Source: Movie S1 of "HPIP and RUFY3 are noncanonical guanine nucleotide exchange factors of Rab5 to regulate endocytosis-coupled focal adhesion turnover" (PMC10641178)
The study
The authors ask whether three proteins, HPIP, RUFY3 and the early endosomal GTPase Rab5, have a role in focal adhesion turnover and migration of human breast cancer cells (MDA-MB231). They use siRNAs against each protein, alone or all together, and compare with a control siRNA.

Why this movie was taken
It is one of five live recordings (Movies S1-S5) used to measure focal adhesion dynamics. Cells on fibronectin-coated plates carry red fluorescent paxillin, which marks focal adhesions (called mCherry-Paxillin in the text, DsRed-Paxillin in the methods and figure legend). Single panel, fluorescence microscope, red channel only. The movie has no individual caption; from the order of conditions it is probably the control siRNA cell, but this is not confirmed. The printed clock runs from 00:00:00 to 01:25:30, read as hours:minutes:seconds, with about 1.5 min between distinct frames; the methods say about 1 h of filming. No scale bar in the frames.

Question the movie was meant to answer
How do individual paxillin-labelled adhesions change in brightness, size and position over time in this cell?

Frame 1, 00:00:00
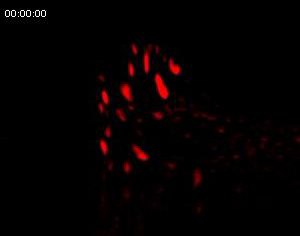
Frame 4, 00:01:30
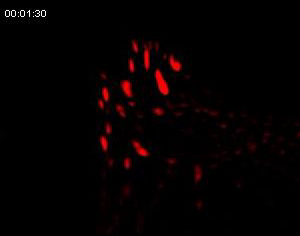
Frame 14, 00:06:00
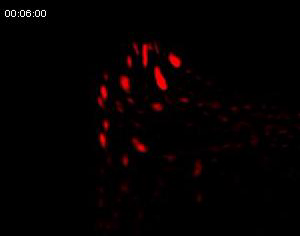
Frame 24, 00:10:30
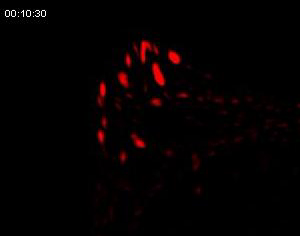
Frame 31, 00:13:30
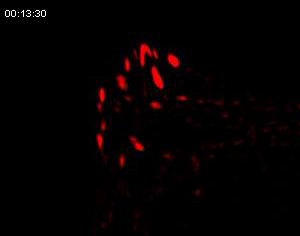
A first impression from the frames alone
Adhesion survival appears to go with orientation: border-parallel plaques are lost, body-directed ones persist or grow. Seen: most lost plaques had steep long axes running roughly along the border (two outer-row plaques, the lower side plaque, the small plaque just inside the side border). The plaques kept or strengthened mostly point toward the weakly attached body or turn that way (the large plaque on the hook's other side, the formerly two-lobed plaque, the interior plaque at the end of the paxillin line, the late streaks facing the body). The plaque just inside the hook, steep at first, shrinks as it turns. The uppermost side plaque is a clear exception, and the hook has arms in two directions. Established: tension along an adhesion's axis can stabilise it. Inference: the dominant contractile axis may have changed, so the cell kept adhesions loaded along the new axis and dismantled the others. That would make turnover a directional selection rather than a random local lifetime, a variable that average assembly and disassembly rates would miss. Position at the border is confounded with orientation.

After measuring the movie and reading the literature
Surviving cell anchors turned; starting angle predicts little
In one breast cancer cell, four of six anchor points that survived the recording swung toward a flatter direction while eight others dissolved, but how an anchor pointed at the start did not reliably predict whether it survived, in this cell or in four others.

Stated first: the tests this claim needs either failed or could not be run. Starting angle did not significantly predict survival in this cell or in any of four others, and the proposed cause, a changed pulling direction, cannot be tested without actin or force images.

Movie S1 shows a paxillin plaque cluster in a control cell, identified from Fig. 6A. Of 14 bright starting plaques matched by hand, eight dissolve and six remain after 85 minutes. The first reader proposed that border-parallel plaques are lost and body-directed ones kept.

Part of that impression is real. The cluster's overall axis goes from 69 to 16 degrees, through turning, losses and births together. Four of six surviving plaques flatten, three with well-defined angles (50 to 20, 44 to 7, about 67 to 13 degrees); one does not and the merged hook could not be scored. Plaque centres rotate under 2 degrees, so the cell or stage did not turn as a block. The montage suggests remodelling, with one end fading.

The survival rule is weaker. Seven of ten steep plaques are lost but three persist. Lost plaques are somewhat steeper (p 0.06), less so once brightness is included (p 0.28). Brightness separates fates slightly better (p 0.036), yet that would not survive correction for the five variables tried, weakens with angle included (p 0.09), and is not significant for fate in the other movies. So I do not replace one rule with another.

Axis choice changes the answer. Lost plaques look border-parallel with a hand-drawn border (p 0.18), not with an automatic one; and against a cell centre guessed from the overview they were the better aimed (p 0.08). In the other four movies angle has no significant effect; S3 leans toward the reader's border version (p 0.058). Those are knockdown cells.

Might turning itself mark survivors? Early turning rates overlap, and a lost plaque turned fastest in the same direction. Tracks in S2 and S3 rotate nearly as much as in S1, although only S1 shows a large axis shift.

I conclude that this is ordinary turnover with re-alignment of some survivors, in one cell; the cause is inferred. The paper marks the disappearing plaques and plots disassembly rates; I found no orientation analysis in its text or Fig. 6, and did not see the images of Fig. S3. The nearest opened paper, PMC6639384, already relates adhesion protein exchange to orientation and edge position. What is left is a small description, not a rule.

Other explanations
Directional selection as first written (about 12%): for, AUC 0.74 against horizontal, end-axis AUC 0.82, more border-parallel by the hand-drawn border, S3 border trend p 0.058; against, none significant, weaker with intensity, three steep survivors, hull result reversed. The axis decides the sign: relative to in-frame streaks on the right 60 lost vs 51 kept, p 0.18; relative to a cell centre guessed from the Fig. 6A overview, lost plaques were better aimed, 8 vs 19 deg, p 0.08. That centre and its scaling are rough guesses.
Brightness/size-dependent loss (about 20%): evidence for and against above.
Position, e.g. retraction of the left edge (about 12%): outer row goes early, but border distance (p 0.86) and x position (p 0.28) do not separate fates; the upper side plaque stays.
Bleaching or display threshold (about 4%): summed signal 333k->268k, about 19%; too small to erase the brighter lost plaques, but can hide remnants.
Rigid rotation, drift, focus (about 2%): rotation under 2 deg; vertical jitter of several pixels does not turn shapes; other-side and line-end plaques brighten while others fade.

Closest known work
Nearest, PMC6639384 (opened): classes adhesions as pointing or parallel to the nearest edge and inner or outer. Zyxin and VASP exchange differs with orientation; paxillin's does not by orientation alone, though its on-rate at outer pointing adhesions is lower than at outer parallel ones. Same variables; it measures exchange, not survival by angle or turning. Left as new: only a one-cell description of individual plaques turning over 85 min beside plaques that dissolve.
PMC4491829 (opened in passages): vinculin tension and adhesion area linked to lifetime; no angle in passages found.
PMC11743931 (opened in passages): model with adhesions preferentially stabilised along fibre direction; simulated, set by matrix.
PMC6481732 (opened in passages): aligned matrix gives organised adhesions and faster cells; not individual fates.
PMC3136503 (opened in passages): tracks paxillin adhesion size, intensity, position and longevity; no angle seen in passages.
PMC3495948 (not opened, abstract opening only): cyclic-stretch model of adhesion destabilisation.

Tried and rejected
Rigid-rotation fit (rejected); cluster-axis survival test in five movies (null for angle); exact permutation and partial rank tests on 14 hand-matched plaques; border-tangent, streak and cell-centre axes (inconsistent signs); track rotation in S1-S5, median absolute 16.8, 14.1, 12.1, 5.6, 7.7 deg per 60 min, so S1 is not distinctive from S2-S3 at track level; S1 signed tracks include turns both ways; time-matched turning rates (no separation). Automatic loss calls include merges and tracker jumps; the stricter version leaves S1 10 lost, 3 kept, 3 ambiguous. Not run: a full survival model with angle, size and position together (too few plaques), and actin or traction tests (no data). My earlier statement that the starting intensity of the just-inside plaque included a neighbour was wrong: 381 is the whole elongated plaque, later tracked in pieces.

